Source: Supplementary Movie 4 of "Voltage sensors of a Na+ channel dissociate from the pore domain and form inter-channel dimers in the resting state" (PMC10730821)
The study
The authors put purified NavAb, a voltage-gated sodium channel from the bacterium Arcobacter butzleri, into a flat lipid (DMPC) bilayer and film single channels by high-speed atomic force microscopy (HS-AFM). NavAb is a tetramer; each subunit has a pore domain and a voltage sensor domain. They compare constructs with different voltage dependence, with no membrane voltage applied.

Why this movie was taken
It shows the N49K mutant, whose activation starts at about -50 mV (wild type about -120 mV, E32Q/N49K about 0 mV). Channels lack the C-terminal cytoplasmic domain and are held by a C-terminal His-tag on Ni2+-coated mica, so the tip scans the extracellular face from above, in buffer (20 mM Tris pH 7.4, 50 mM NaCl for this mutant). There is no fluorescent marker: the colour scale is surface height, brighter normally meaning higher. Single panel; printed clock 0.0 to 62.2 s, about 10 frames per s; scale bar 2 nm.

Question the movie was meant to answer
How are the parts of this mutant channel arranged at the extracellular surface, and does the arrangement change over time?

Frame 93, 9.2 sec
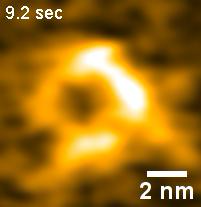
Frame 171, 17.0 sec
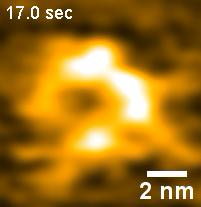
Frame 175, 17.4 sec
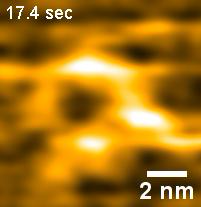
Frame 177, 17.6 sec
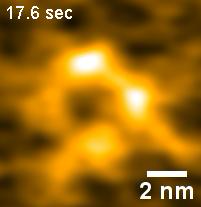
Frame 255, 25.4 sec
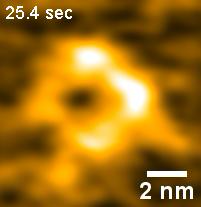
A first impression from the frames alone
A spur recurs about 4-5 nm from the pore centre, rotated from the lost arm's course, and could be the displaced sensor. Seen: after 9.2 s a corner, spot or short spur repeatedly projects from this side (10.6, 21.2, 39.2, 40.8, 51.6, 62.2 s), most clearly as a finger at 51.6 s and a broad stub at 62.2 s. It lies roughly 35 degrees around the pore from the old arm course, by my estimate from the scale bar. Inference: the missing sensor may have swung around the pore and parked outside the next subunit, instead of diffusing away. A tethered sensor with a second docking site would be a new arrangement.

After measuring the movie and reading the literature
Side bump probably neighbour's sensor, not a runaway
A small bump at the edge of one sodium channel is real, but a weaker form was there before the upper-right arm vanished, and it sits where the authors already placed the second tip of the neighbouring voltage sensor; its identity was not directly tested.

Each NavAb voltage sensor can show two extracellular tips, S1-S2 and S3-S4. In this single N49K channel the upper-right arm vanishes at 9.2 s. The first reader saw a spur nearby and suggested the lost sensor had swung round and parked there.

First, what failed. If the spur belonged to the lower-right sensor, the two might move together; over 260 frames their angles do not correlate (r=-0.06) and their heights hardly do (0.09 after correction). Noise in single frames is high, but this test does not support my reading. A sensor tag or rotated scan cannot be had, so identity is untested.

The spur itself is real. It appears in 12 of 12 block averages after 9.2 s, at 10-12 degrees and 4-5 nm from the pore centre, 38 degrees from the old arm. Its height rises from 91 to 115 units in the frame in which the arm goes. It is a steady bump seen through noise, not one that comes and goes.

The displaced-sensor reading is not supported. A weaker bump already stands above both neighbours in 57% of frames before the loss. It lies 2.7-3.1 nm from the lower-right arm, against about 3.2-3.5 nm between the two tips of one sensor in the paper. The lower-left arm has a similar bump that does not change, and a faint one beside the lost arm goes with it, though close to the printed clock. Lost and gained heights do not balance, but clipping makes that indecisive.

The source paper already has the bump: its localization map shows a spot there, its drawing gives it to the docked neighbouring sensor, and five white arrowheads point to that side, one at 2.5 s, before the loss. Against a neat match, only the 12.0-s arrowhead falls on an exceptional spur frame.

What I did not find in the paper is the coincidence at 9.2 s: arm lost, upper and right pore domains and spur brighter for the remaining 53 s, left and lower parts nearly unchanged. Tip broadening or scan tailing may give 7-18 of the spur's 25 units. It is one event in one channel, so any coupling is conjecture. Neither of two other movies opened repeats it.

Verdict: real, already marked and assigned by the authors; neighbour's second tip about 0.6, parked lost sensor about 0.12.

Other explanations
- Displaced upper-right sensor parked at the spur (about 0.12). For: same-frame step and gain beside the lost arm; the failed co-movement test leaves it open. Against: weak bump pre-exists; arm-site loss -219 against spur +110 and whole-sector gain about +510 units·nm2, with pore domains clipped in 24-33% of pixels so not decisive; correlation of arm and spur heights near zero within epochs (-0.06, -0.02; partial -0.26 before, 0.00 after, so a slight exchange before 9.2 s is not excluded); spur 89.5 against 92.2 with arm strong or weak; spur still 110 in the one frame where the arm clearly returns (30.0 s), but 75 at 17.4 s, a streaked frame. 
- Tip broadening or fast-axis tail beside the brighter right pore domain (sole cause about 0.15; likely contributes). For: spur nearly parallel to the scan lines; regression on pore-domain brightness predicts 7-18 of 24.6 units. Against: 9-18 units remain at matched brightness (though the groups are not perfectly matched for the right pore domain, 206 against 215); crest at rows 84-86 while the pore domain is tallest near row 100; upper pore domain casts no tail. 
- Other local change, e.g. lipid or debris under that side (about 0.1): cannot be tested. 
- Global tip, gain or display change (<0.03): left, lower and lower-left parts hardly change.

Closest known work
- PMC10730821 (source; opened): same movie and bump, assigned to S3-S4 of the docked neighbouring sensor; N49K binding described as intermittent; full dissociation in E32Q/N49K. Left over: the coincidence of arm loss, spur gain and pore-domain brightening at 9.2 s. 
- PMC9986516 (opened at passages): single-molecule FRET of the NavAb (N49K background) voltage sensor, three conformational states of S4; concerns motion within a sensor, not a sensor moving round the pore. 
- PMC6882556 (opening only): KvAP has non-domain-swapped sensors; a between-channel difference. 
Three searches gave no report of a sensor re-docking on the next subunit; a limited search.

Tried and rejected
- Fourier phase correlation failed on a library argument; replaced by normalised cross-correlation. 
- Arm/spur exchange frame by frame: none clear. 
- Height balance proposed by the reader: does not balance, but clipping limits it. 
- Co-movement of spur and lower-right arm: not found, against my reading. 
- Arrowhead frames as the brightest spur frames: only 12.0 s. 
- Sensorless control in E32Q/N49K: inconclusive. 
- Scan-axis rotation and sensor tag: not available.

